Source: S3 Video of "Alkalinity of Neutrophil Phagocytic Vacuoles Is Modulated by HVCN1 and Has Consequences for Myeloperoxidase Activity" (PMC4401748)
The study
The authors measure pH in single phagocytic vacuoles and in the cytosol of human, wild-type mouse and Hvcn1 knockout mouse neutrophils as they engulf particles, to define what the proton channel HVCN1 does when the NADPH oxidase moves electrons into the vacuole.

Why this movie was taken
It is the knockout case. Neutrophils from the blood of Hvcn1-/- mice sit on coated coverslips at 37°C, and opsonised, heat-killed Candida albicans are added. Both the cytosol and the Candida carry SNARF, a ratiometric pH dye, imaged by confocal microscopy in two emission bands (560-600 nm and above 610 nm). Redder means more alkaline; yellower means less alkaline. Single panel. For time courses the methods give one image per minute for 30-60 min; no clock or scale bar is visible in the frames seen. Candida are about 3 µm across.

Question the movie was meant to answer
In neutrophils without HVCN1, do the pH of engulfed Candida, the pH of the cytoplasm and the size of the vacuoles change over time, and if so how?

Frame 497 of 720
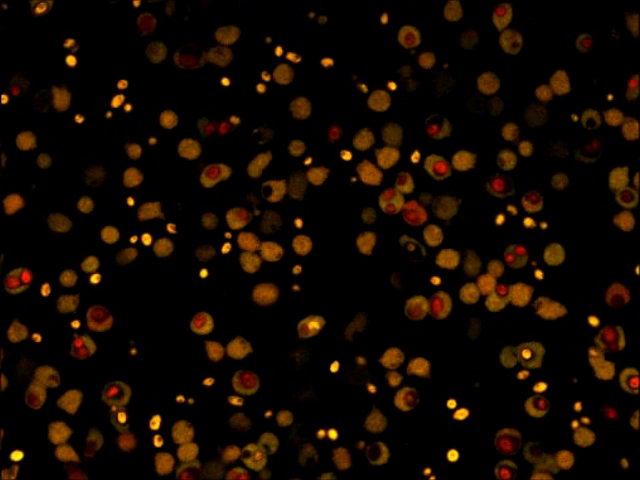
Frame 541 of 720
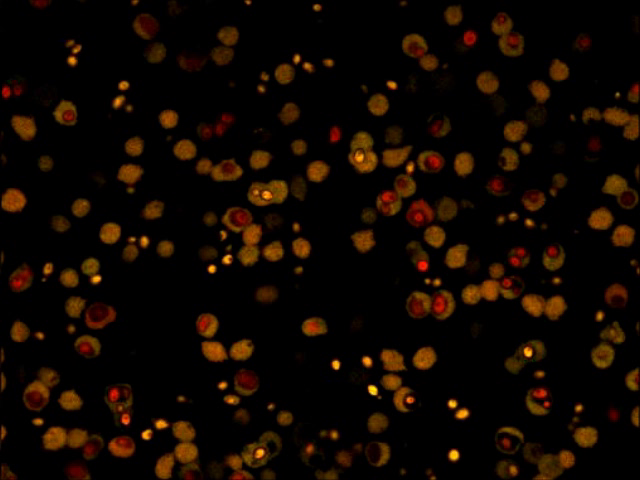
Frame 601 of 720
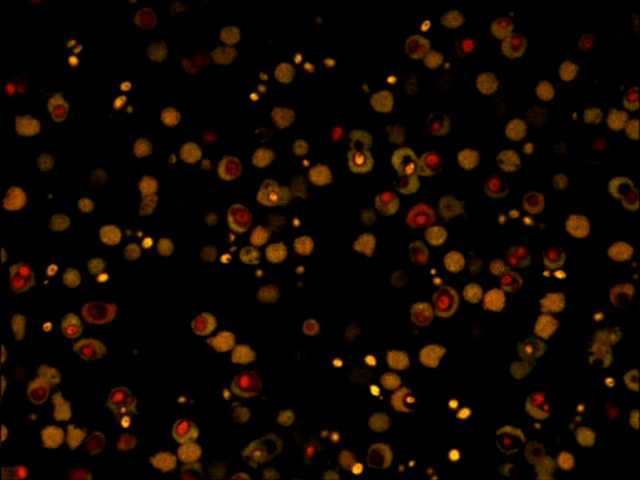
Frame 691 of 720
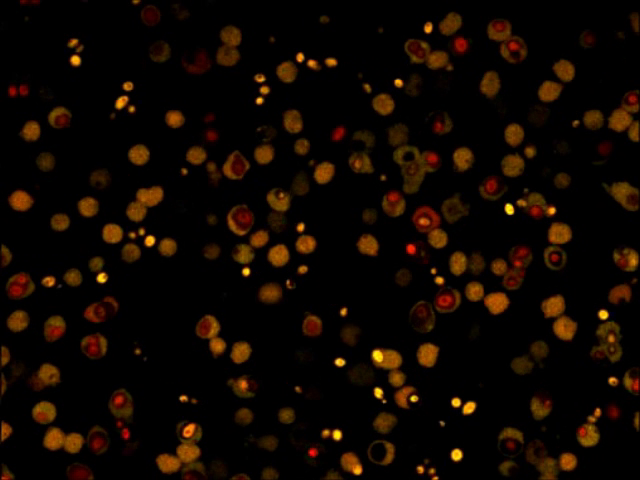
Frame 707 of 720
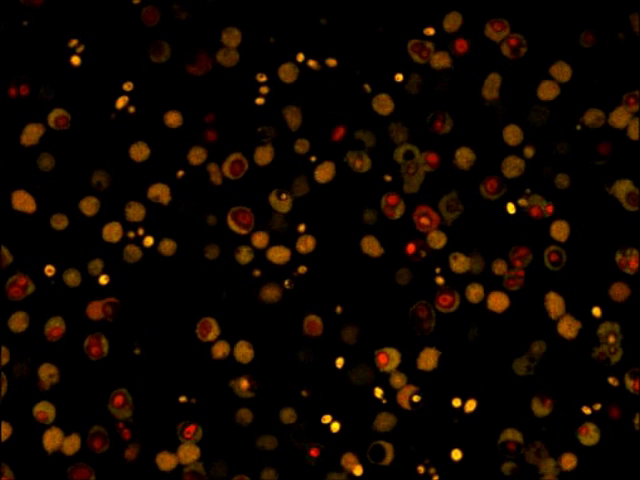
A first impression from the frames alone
The vacuole-cytosol pH relationship appears to invert: a less alkaline yeast inside strongly alkaline cytosol. Frames: this host holds alkaline prey from about frame 171 in less alkaline cytosol. The cytosol recovers around frames 391-411 and is strongly alkaline-shifted from about 451-497. From 601, and clearly by 688-707, the yeast reads much less alkaline while the cytosol around it stays shifted. Inference: my notes suggested a spent oxidase or a leaky vacuole. A vacuole leaking only into this cytosol should settle near the cytosol's pH, not on the acid side of it. That leaves three main options: the prey is open to the medium, the vacuole is actively acidified late, perhaps by a V-ATPase once the oxidase stops, or SNARF reads differently in yeast and cytosol. If it is the same yeast, its return also argues against permanent oxidation of its dye as the cause of the earlier shift.

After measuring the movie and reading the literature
Yeast turns neutral inside an alkaline neutrophil
In one of three neutrophils without HVCN1 whose cell body turned alkaline in this movie, the swallowed yeast drifted back to nearly the colour of yeast outside, as the authors' companion movie shows in one cell shortly before it let its yeast go.

Cause first: nothing in this movie tests whether this host's vacuole was open, and its yeast is never seen to leave. What is seen is the change itself.

A neutrophil without HVCN1 that has swallowed a SNARF-labelled Candida normally shows a red, very alkaline yeast in a less alkaline cell. In one host near x 420, y 218 that order reverses. Its yeast reads 7.4-10 in clean images up to frame 587, falls image by image to 2.0 at 691, and is 2.7 at 707. Its cytosol, 1.7 early on, reaches about 5 by 527 and stays there. Other cells hold at 1.9 and uneaten yeast at 1.5-1.9. Only 44 images are distinct, so this spans about eight. One ringed particle is seen throughout, though a single plane cannot rule out replacement.

The count is small. Of three S3 hosts followed with lasting cytosol reddening, one shows the reversal; the other two reach 4.1 and 3.3 without a yellow yeast. A fourth host went from a red yeast (7.0) to a yellow one (1.9) in one image without a red cytosol afterwards. So the two changes need not go together, at least if that yeast is the same one.

Of the reader's options, different dye behaviour fails: the authors calibrated yeast and cytoplasm separately, and the cytoplasm curve is the flatter (Fig 3D). A V-ATPase is not excluded, but the yeast stops near the uneaten value. Opening to the medium is best supported, mainly by one host in S4: its cytosol reddens, the vacuole collapses, the yeast turns yellow inside the red cell, stays about six images, leaves, and turns red again in a neighbour. There the cytosol partly recovers; here it does not, and here the fall is slower. No such cell was found at the images sampled in the two human movies.

The paper already reports it. Vacuoles collapsed in about 3% of knockout cells, with sudden alkalinisation of the cytoplasm, citing S3 and S4. Ruptured vacuoles released organisms whose fluorescence reverted to extracellular levels, so the dye was not permanently altered. A later methods paper repeats the point (PMC5564471). Figs 3 and 5 and S4 Fig add no further account of the event.

What is left is the order: cytosol first, yeast minutes later, in two hosts that may come from one recording, with counter-examples in the same field. The observation is real and already explained in its main part, so it scores low.

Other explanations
Late acidification by a V-ATPase in a sealed vacuole: about 10%. For: gradual course, no release seen. Against: the yeast stops above or near the uneaten value, not below it; in S4 the same change precedes release. No inhibitor test exists for this event.

Replacement yeast, or a second yeast in another plane: about 8%. For: dim yeast at 661, single plane. Against: smooth ratio series, one particle in one ring. A nearby host (410,398) goes from 5.3 to 1.1-1.7 with cytosol only 1.9 to 2.4 and may well hold a new yeast.

Leak into the cytosol only: about 3% for the yeast's endpoint, since it would settle near 5, not 2. It remains a reasonable, untested cause of the earlier cytosol reddening.

Dye reads differently in yeast and cytosol: about 3%. Fig 3D makes the gap larger.

Display or codec artefact: about 1%; neighbours and uneaten yeast are stable.

Separately, damage to cytosolic dye could inflate the cytosol shift (about 15% as a contribution): red did not rise as green fell. Against: partial recovery in S4.

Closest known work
PMC4401748 (source, opened): nearest. Same movies, same event, same explanation (rupture, reversion) and same dye argument. Left over: only the order and lag, in 1 host of S3 and 1 of S4.
PMC5564471 (opened, JoVE 2017): repeats that in S4 of the source the particle returns to its original colour on release, so the dye is not irreversibly altered; alkaline host cytosol at release not treated in the passages read.
PMC5329019 (opened, passages on rupture, collapse, release): same method; no such event there.
PMC3430864 (search result only, not opened): non-lytic expulsion of Candida albicans from macrophages; different cell.
PMC9302974 (search result only, not opened): Cryptococcus transfer between macrophages, tied to acidification; different cell and fungus.

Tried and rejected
Automatic yeast picking by brightest red+green failed on many early images; dropped. Minimum lumen red as a test for lost vacuole fluid was too noisy (11-70) and decides nothing. The fixed annulus and hand spots in S4 partly missed the cytosol; the rim measure replaces them but still scatters (3.5 at 721, 2.5 at 751). S4 yeast picks at 601, 1021, 1051 and 1261 onward are off target. Template search for S4 inside S3 is weak. The rim screen's one-off hits in S3 (e.g. 538,393 and 442,306) were not followed; from their appearance they are probably vacuoles.

